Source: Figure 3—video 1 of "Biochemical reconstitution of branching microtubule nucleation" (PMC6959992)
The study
The authors use purified Xenopus laevis proteins, in a cell-free system, to ask how the microtubule nucleator γ-TuRC and two other factors, augmin and TPX2, contribute to making microtubules in the presence of existing ones.

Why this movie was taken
It is the test with all three factors together. A GMPCPP-stabilized template microtubule (Alexa-568 tubulin, shown green) is fixed to a PEG-passivated cover glass by biotin-neutravidin links. Augmin (50 nM), TPX2 (50 nM) and γ-TuRC (10 nM) were added for 5 min and unbound protein washed away. Bovine tubulin (20 µM in total, 1 µM of it Cy5-labelled, shown red) and GTP were then flowed in. The three factors are not shown in a colour of their own. Single-panel TIRF microscopy, objective warmed to 33°C, one image every 2 s; the printed clock runs from 0 to 156 s. The delay between adding tubulin and 0 s is not stated. Scale bar 5 µm.

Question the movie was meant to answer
Do new microtubules form under these conditions, and if so, where, when and in what orientation relative to the template?

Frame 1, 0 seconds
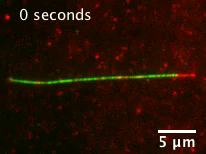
The system is a minimal version of branching nucleation, the process that multiplies microtubules inside spindles. Spontaneous assembly from αβ-tubulin is slow because small oligomers fall apart. γ-TuRC bypasses that step by offering a ring of γ-tubulin that caps the minus end and leaves the plus end free to grow. In other work, augmin and TPX2 bind existing microtubules and help bring γ-TuRC to their sides. Here only purified factors, preloaded on a GMPCPP-stabilized template that cannot readily depolymerize, meet fresh GTP-tubulin. The test is whether they suffice to start daughters on the lattice, and at what angle and polarity.

At clock zero, polymerization is already under way: Cy5-tubulin has added about 2.4 µm to one end of the roughly 22 µm template, while the opposite end shows only a faint spot. This asymmetry suggests that the extended end is the faster-growing plus end, which would give a polarity reference for any branch. No daughter filament yet leaves the template's side. Patches of Cy5-tubulin do lie along the lattice; they could be tubulin held by bound TPX2 or γ-TuRC, or very short nascent polymers, but with the factors unlabelled, this frame cannot distinguish these. Scattered Cy5 spots off the template are probably tubulin stuck to the glass.

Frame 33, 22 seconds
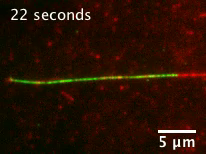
Tubulin assembly is now proceeding on the template's end, in a separate microtubule, and probably along the template's side. The extended end gains Cy5-tubulin at roughly 4 µm/min and leaves the field, while the opposite end adds only about 0.3 µm. This supports the plus/minus assignment.

A faint Cy5 strand lies about 0.4 µm from the lattice. It starts near a Cy5 patch about 3.4 µm from the presumed minus end, reaches about 2.5 µm plus-end-ward from 8 s and about 3 µm by 22 s. It could be a nascent daughter growing almost parallel to the template, but it is too close to resolve as a branch.

A short Cy5 filament appears by 4 s beside the template and lengthens to about 1.9 µm. Its near end stays put while its far end grows outward and swings from nearly perpendicular to oblique, so it is probably tethered at one point. γ-TuRC stuck to the glass could hold and cap that end; spontaneous nucleation, seen from 14 µM tubulin in other work (PMC7338055), is another source, though both ends then grow. About 1.3 µm separates it from the template, so it is not counted as a branch.

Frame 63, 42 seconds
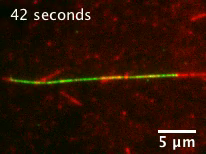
The system now shows its first candidate branches. The clearest is a Cy5 microtubule, visible by 36 s and 3–4 µm long, that rises from the template about 3.5 µm from its presumed minus end, where a Cy5 patch already lay. It makes a shallow angle of roughly 25° and points toward the template's plus end, as expected if lattice-bound γ-TuRC caps its minus end and its outer plus end grows. Outer-end growth is not yet clear, so its polarity remains provisional.

The faint strand beside the lattice ends about as far from the same patch as this daughter's tip, and it vanishes at 34 s, just before the daughter appears. The daughter therefore probably grew alongside the template and then swung away at its root. This makes capture of a preformed filament less likely, though it is not excluded.

Farther along, Cy5-tubulin builds up at two neighbouring sites from about 30 s. One becomes a short stub that protrudes from the lattice by 36 s and reaches about 1.4 µm, leaning toward the minus end; the other remains a compact spot. Both may be nascent branches. The template's minus end adds only about half a micrometre.

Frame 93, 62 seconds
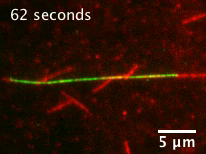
Branching is now convincing: three daughters project from the template, and at least two can be followed from tiny starts. The two Cy5-tubulin buildups noted earlier elongate into filaments of about 3 and 2 µm with attached ends staying on the lattice. Growth outward from a fixed base is what lattice-bound γ-TuRC capping each minus end should produce. The first candidate behaves likewise, gaining roughly 1.2 µm at its outer end (about 3.5 µm/min), which strengthens its provisional polarity.

Orientation is not uniform. Two daughters lean toward the template's plus end, at about 25° and 45–50°, but the middle one points toward its minus end, about 35° from the lattice. The 45–50° daughter stood nearly perpendicular at 54 s, so its attachment probably pivots.

A possible fourth start appears at 56 s: a faint, nearly perpendicular stub, about 1.6 µm long by 60 s, rises from a bright Cy5 spot about 1 µm plus-end-ward of the first root.

Near the free filament, a microtubule about 2.5 µm long appears by about 50 s, moves, and joins or crosses it by 58 s. This resembles a branch but arose by landing, a reminder that contact alone does not prove nucleation.

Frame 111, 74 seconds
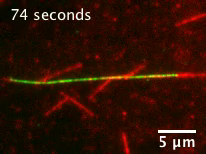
The system elongates the daughters it has started, and new polymer also appears along the template's axis. All three daughters grow at their outer ends while their roots stay on the template, gaining roughly 0.8–1.3 µm in 12 s (about 4–6 µm/min) to reach about 6.3, 3.7 and 2.8 µm. The template's presumed minus end hardly changes, so these outer ends behave like plus ends. In other work γ-TuRC-nucleated microtubules likewise grow only at the plus end (PMC7338055). Off-template microtubules advance at similar speed, so attachment does not noticeably slow growth.

From 66 s the first 1.4 µm of Cy5 extension beyond the template's plus end becomes roughly 1.3–1.5 times brighter, with a sharp front that reaches about 1.8 µm by 74 s. A second microtubule probably lies alongside the extension; whether it is a near-parallel daughter or a captured filament cannot be seen.

Branch angle remains flexible: the daughter nearest the plus end drops to about 30° by 66 s, while the middle one steepens slightly. The free pair's contact point shifts, consistent with a loose crossing. The faint stub near the first root persists and tilts toward the plus end, but is too dim to count.

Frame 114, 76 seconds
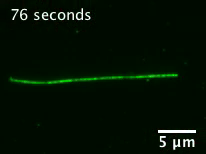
The microtubules almost certainly did not disassemble in these 2 s. All Cy5 signal has disappeared at once, from daughters, template extension, free filaments, glass-bound spots and background alike, so this frame most likely lacks a usable Cy5 image. Catastrophe would shorten filaments from their ends, and even fast shrinkage, tens of µm/min in other work, would remove only about 1 µm in 2 s. It would not clear tubulin stuck to the glass. Daughter growth, angle and number therefore cannot be judged here.

The Alexa-labelled template remains about 22 µm long with the same gentle bend, as expected for a fixed GMPCPP lattice. Seen alone, it runs without an obvious break past the three branch roots, and no Alexa-labelled arm lies where the daughters were. This supports daughters built from newly added tubulin rather than peeled template pieces, although it cannot distinguish local nucleation from capture of a new microtubule.

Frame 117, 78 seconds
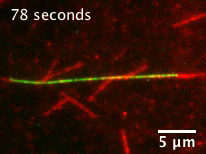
The microtubule network survived the interval, and a fourth daughter can now be counted. Cy5-tubulin reappears at once in the earlier daughters, template extension and free filaments, so the 76-second frame did lack a usable Cy5 image. The three known daughters keep their roots and measure about 6.5, 4 and 3 µm; growth since 74 seconds cannot be separated from measurement error.

The faint stub is now a filament of about 3.4 µm, standing at roughly 60° and leaning toward the template's plus end, which makes three of four daughters plus-end-directed. Growth in a few seconds at the rates seen here would add only about 0.4 µm, so much of its length probably tilted down into the TIRF field. Its base lies at the Cy5 spot it rose from, about 1 µm plus-end-ward of the first daughter's root, so the two daughters have separate roots. There the first daughter runs only about 0.3 µm from the template, so the fourth could be rooted on either. Its start as a small stub at this spot favours nucleation there, although part of its growth was out of view.

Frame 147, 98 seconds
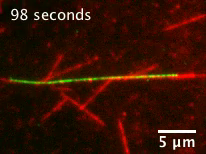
The system is extending its four daughters, which keep their roots while their outer ends add tubulin. The middle and most plus-end-proximal daughters reach about 5.6 and 4.2 µm. The fourth reaches about 4.2 µm and brightens, probably by lying closer to the glass. The first measures about 8.5 µm, but its tip meets a pre-existing Cy5 spot, making its end uncertain. Off-template filaments grow at similar rates, so all appear to share the same tubulin supply and plus-end kinetics.

The middle daughter meets the free filament by 88 s and no tip is visible beyond it through 98 s, either because growth pauses or because the tip is out of the TIRF field.

A probable fifth daughter appears abruptly at 90 s, about 2 µm long, near the template just plus-end-ward of the fourth root, and settles by 92 s parallel to the lattice about 0.9 µm away. A faint Cy5 link joins its minus-end-ward end to a patch on the template, so it probably swung into view on a root.

Beyond the template's plus end, the brighter Cy5 segment lengthens to about 2.4 µm and shifts from side to side of the older extension, as a separate microtubule tethered at its base would.

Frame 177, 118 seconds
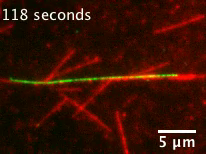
The reaction is still mainly elongating existing daughters, and the middle branch grows past the free filament. A faint tip shows beyond the crossing by about 104 s and lies about 1.5 µm past it by 118 s. Its average advance since first contact, close to 4 µm/min, matches the other daughters, so contact caused little lasting delay and its tip was probably hidden above the TIRF field for a while.

The steep fourth daughter and the most plus-end-proximal daughter each gain about 1.5 µm, reaching roughly 5.7 µm, while their roots hold. The fourth also tilts from about 57° to 47°. Off-template filaments add 1.0–1.4 µm, again consistent with a shared tubulin supply. The first daughter's visible end stays near the Cy5 spot, so growth there is uncertain. The probable fifth daughter extends about 1.4 µm toward the template's plus end while its linked end stays put, as a minus-end-capped daughter should.

From about 100 s another Cy5 front emerges from near the most plus-end-proximal root and advances about 1.3 µm along the lattice toward the plus end. It behaves like a near-parallel daughter, but overlap hides its root. The brighter segment beyond the plus end also widens, so at least two microtubules probably lie there.

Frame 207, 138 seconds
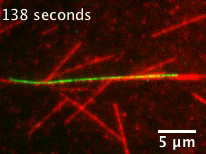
The system keeps lengthening its existing daughters, and the first branch now shows clear tip growth again. Its tip lies nearly 2 µm beyond the Cy5 spot that had hidden its end, so that spot was no lasting barrier. The fourth and middle daughters each gain about 1.4 µm (roughly 4 µm/min) and the most plus-end-proximal one about 1 µm, while all roots hold. With stationary roots after more than a minute of growth, minus-end capping at the lattice remains the best explanation.

The near-parallel Cy5 front gains about another 1.3 µm along the template (close to 4 µm/min) and by 138 s separates as a distinct line between the lattice and the most plus-end-proximal daughter. This growth matches that of an individual microtubule, so it is probably another daughter held almost parallel, perhaps by TPX2, though overlap hides its origin.

A filament about 2 µm long appears away from the template, faintly at 124 s and clearly by 128 s, probably by settling onto the glass, so microtubule assembly is not confined to the template. The probable fifth daughter lengthens toward the plus end with its faintly linked end in place.

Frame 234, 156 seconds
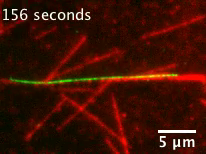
The system ends as it has run, lengthening existing daughters while starting no further clear branch. The middle daughter gains about 1.3 µm (roughly 4 µm/min), the fourth about 1 µm and the first somewhat less than 1 µm, with all roots in place. The most plus-end-proximal daughter is the exception: its visible tip hardly advances, then the filament pivots from roughly 20° to 12° from the lattice after 152 s. Its plus end may have paused, or its tip may lie above the TIRF field; the pivot again indicates a flexible root.

The near-parallel daughter beside it adds roughly 0.7 µm. Beyond the template's plus end, the bright Cy5 segment reaches the field edge by 150 s, and a filament bends away there, so at least two microtubules lie together. A nearby free filament's visible end jumps in by about 1.4 µm at 150 s; it had jumped out by a similar amount at 136 s, so its end more likely dips in and out of the TIRF field than shortens.

Four oblique branches, three plus-end-directed, and probably two shallower daughters support templated nucleation by these factors, although overlap and unseen growth leave some origins open.

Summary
This reconstituted system multiplies microtubules from an existing one. In other work, augmin and TPX2 help bring γ-TuRC to a microtubule's side, where its γ-tubulin ring templates a daughter and caps its minus end. Here those proteins are unlabelled, so their positions are inferred.

At 0 s Cy5-tubulin already extends the template's faster-growing, presumed plus end, and patches of it dot the lattice. From 8 s a faint strand lies beside the lattice; it vanishes at 34 s, and the first daughter stands out from the same place at 36 s. Two sites build up tubulin from 30 s and become daughters, making three by 62 s. A fourth starts as a steep stub at 56 s and can be counted at 78 s. A probable fifth appears at 90 s, and a near-parallel one advances along the lattice from about 100 s. Roots hold while outer ends add mostly about 4 µm/min, so the four oblique daughters reach roughly 7–11 µm by 156 s, although the most plus-end-proximal daughter's visible tip nearly stops late. Microtubules also appear off the template from 4 s. The loss of all Cy5 signal at 76 s was a missing image, not disassembly.

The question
Yes, new microtubules form, and the movie shows clearly that they do so on the template's sides. Two grow from tiny lattice-bound starts between 30 and 62 s; four are present by 78 s and keep their roots through 156 s.

When and in what orientation are answered only partly. The delay after tubulin addition is unknown. The first daughter probably grew along the lattice before it swung out, and the fourth began as a stub, so nucleation is likely for both, but their births were not fully seen. Three oblique daughters lean toward the presumed plus end, at roughly 10–60°, the middle one leans toward the minus end, and two probable daughters grow nearly parallel toward the plus end. Outer-end growth implies plus ends outward. Polarity was not marked, and this movie cannot show which factors are necessary. Off-template microtubules also show that some assembly is not templated; at this tubulin concentration spontaneous nucleation is known (PMC7338055).

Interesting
1. Branch roots are flexible. The most plus-end-proximal daughter swings from nearly perpendicular at 54 s to about 12° at 156 s, and the first and probable fifth daughters seem to swing away from the lattice within 2–4 s. The pivoting is certain for the former; its cause is not. Augmin contains a flexible hinge in structural work (PMC9512787), and the middle daughter's reversed direction might reflect a flip before it was long enough to see. Faster imaging of labelled augmin and γ-TuRC, with polarity-marked templates, could test this.

2. Cy5-tubulin patches mark later roots: the first root carries one from 0 s, and spots precede the fourth and probable fifth. The first and fourth roots are about 1 µm apart. TPX2 condenses with tubulin on existing microtubules in other work (PMC6959270), so it might concentrate tubulin there, but the patches could also be short nascent polymers. Labelled factors and omission of TPX2 would help.

3. The Cy5 extension beyond the template's plus end brightens from 66 s, with its own advancing front that swings from side to side, and reaches the field edge by 150 s. At least two microtubules probably lie together, perhaps bundled by TPX2, which bundles microtubules in other work; their origin is uncertain. A wider field, intensity calibration and a TPX2 titration could test it.

